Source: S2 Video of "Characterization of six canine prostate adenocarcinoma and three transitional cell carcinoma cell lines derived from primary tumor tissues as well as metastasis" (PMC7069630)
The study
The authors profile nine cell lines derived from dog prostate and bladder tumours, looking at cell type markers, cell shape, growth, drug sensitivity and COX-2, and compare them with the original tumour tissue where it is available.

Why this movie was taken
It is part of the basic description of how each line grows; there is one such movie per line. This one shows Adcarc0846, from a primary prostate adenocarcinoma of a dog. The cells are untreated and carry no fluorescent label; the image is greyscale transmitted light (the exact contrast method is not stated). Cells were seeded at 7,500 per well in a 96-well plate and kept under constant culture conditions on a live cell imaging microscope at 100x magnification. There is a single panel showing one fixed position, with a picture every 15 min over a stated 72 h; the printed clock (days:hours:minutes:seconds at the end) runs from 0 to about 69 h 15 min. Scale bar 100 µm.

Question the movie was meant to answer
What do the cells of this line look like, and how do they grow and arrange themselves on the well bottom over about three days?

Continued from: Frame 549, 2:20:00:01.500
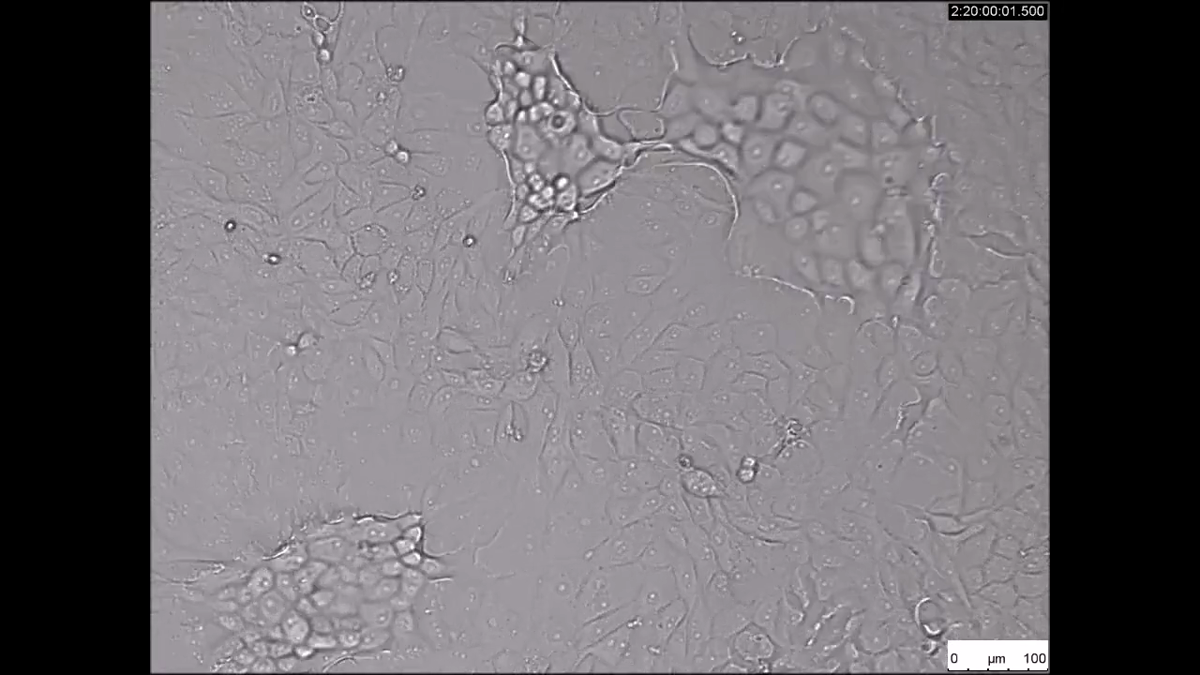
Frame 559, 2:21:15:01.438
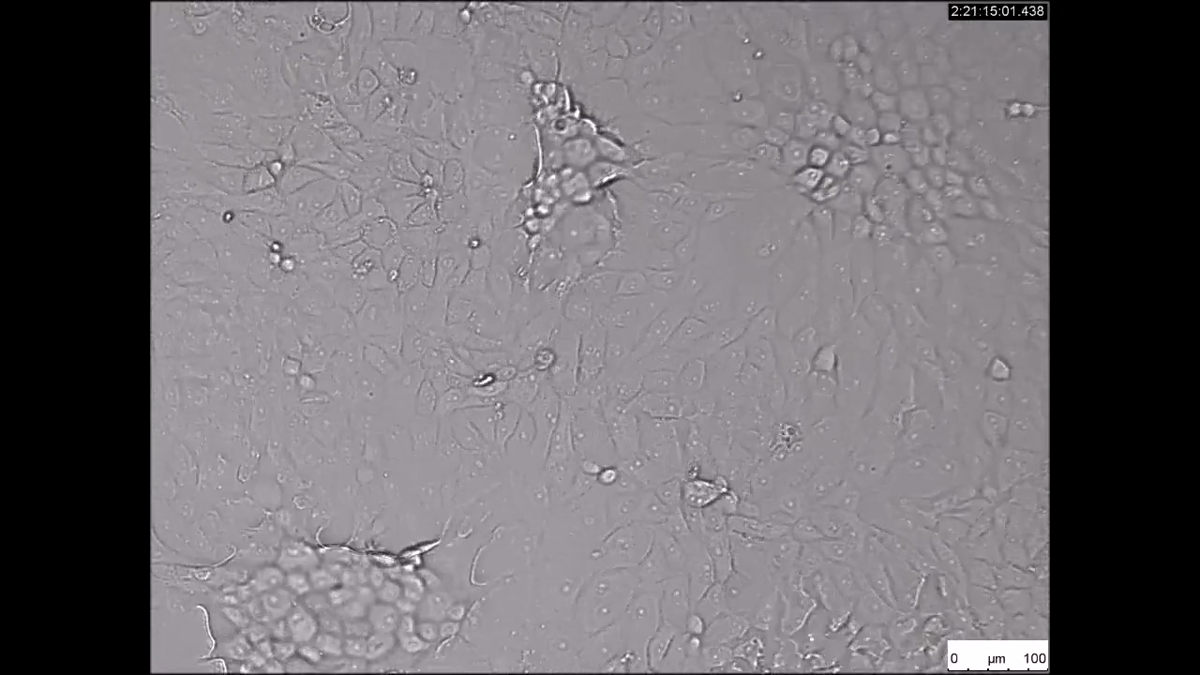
The tumour sheet's new large dome suddenly loses its lift, while the lower patch refills. The dome first extends to the far margin of the field, and its connecting stalk is gone by 68:30 without an immediate collapse, so it no longer depends on that possible channel. Its lower rim draws in, bunching cells, until 69:00. Within the next 15 min the rim vanishes and flat, sharp, still closely packed polygons remain. This fits fluid venting and the joined cells settling back; the lower patch stays blurred, so focus change is not the cause. That patch broadens and gains a new arched edge, while smooth cells bulge from the narrow group's lower flank.

Division persists even inside the dome: a thickened cell at 68:45 is paired at 69:00. Another, above the lower patch, does the same.

By now this line has gone from loose, thin islands to a crowded, proliferating epithelial sheet that repeatedly lifts and settles. Domes suggest sealed junctions and fluid transport, but neither was measured.

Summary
These carcinoma cells spread thinly on plastic, divide from the first hours, pull on their neighbours through actomyosin, and apparently hold them through firm junctions. At 0 h they form loose islands with bare plastic between. Flat cells repeatedly thicken, become a pair and flatten again; an isolated trio turns into four cells by 7 h, so growth is real and not just immigration. Spreading and division merge the islands by about 18 h, and by 36 h the cells cover nearly all the surface. Crowding then sharpens cell outlines: spindles and ridged borders appear from about 41 h and a partial, impermanent cobblestone around 50–53 h.

From about 55:30 the balance shifts. Patches of joined cells lift, spread, bunch and resettle, first at one lateral margin. A site near the upper margin lifts in a small ring from about 56 h, flattens at 61:45 and rises again by 63 h. A neighbouring dome reaches nearly 300 µm at 68 h and flattens abruptly by 69:15. Trapped fluid and contraction probably act together, with adhesion to the plastic as the weak link. Cells keep dividing throughout, while blebbing and fragmentation, probably apoptosis, remove some members.

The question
The movie answers this clearly for shape and arrangement, and roughly for growth. The line grows as a cohesive, adherent epithelial sheet. Its cells are mostly flat and polygonal, with prominent nucleoli and granules around the nucleus, and a changing minority are spindle-shaped, tailed or angular. The frames at 0 h, 27 h and 59:30 show islands, then a near-continuous sheet, then a crowded layer with a raised cluster. Those at 65:00 and 69:15 show raised patches forming and changing. A rough count in a fixed 0.45 mm² goes from about 100 bodies at 0 h, some of them debris, to about 190 at 24 h and 220 at 30 h. Cell number thus about doubles in the first day; overlap, death and immigration make this a coarse figure, not a doubling time. By contrast, Adcarc1258, filmed the same way, stays largely rounded and piles into clusters without forming a flat sheet. One field may not represent the line.

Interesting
1. Domes rise, shift and empty within hours, some more than once at one place. In other epithelia domes form when fluid pumped across the layer peels it from the dish, and collapse may follow a local break in the layer (PMC10690596). Among the prostate adenocarcinoma lines of this collection, Adcarc0846 has the highest expression of the claudin-1, -3, -4 and -7 genes, and Adcarc1258 the lowest of all (PMC8812184), which fits sealed junctions here. I am moderately confident that fluid is involved, less so about transport. Height imaging, ZO-1 staining, ouabain to block the sodium pump, and blebbistatin to block contraction would separate fluid pressure from tension.

2. Dividing cells often round only briefly or incompletely, with pairs forming and flattening within about 15–45 min. In HeLa cells, mitosis weakens grip on the matrix and strengthens grip on neighbours (PMC10104879); something similar could limit rounding here. Two cells differ: one is four-lobed at 30:30 and two-lobed for two hours, and one stays round from about 51 h to 56 h, then flattens as a single cell. These may be faulty divisions. I am confident that the ordinary pairs are divisions, but unsure of these two. A DNA dye, imaging every 2 min, and sparse versus dense cultures would test it.

3. Death accompanies growth, and its remains persist. One cell blebs at 7 h, condenses into a sphere by 9:15, and is still there at 53 h. Another collapses into blebs within 15 min at 27:15, stays put for many hours, then glides nearly 300 µm over the sheet and leaves the field by 45 h. Neighbours thus seem to clear dead cells poorly, or imaging may stress them. I am fairly sure of death, unsure of mechanism. A caspase-3/7 reporter, a pH-sensitive engulfment dye and unimaged control wells would help.

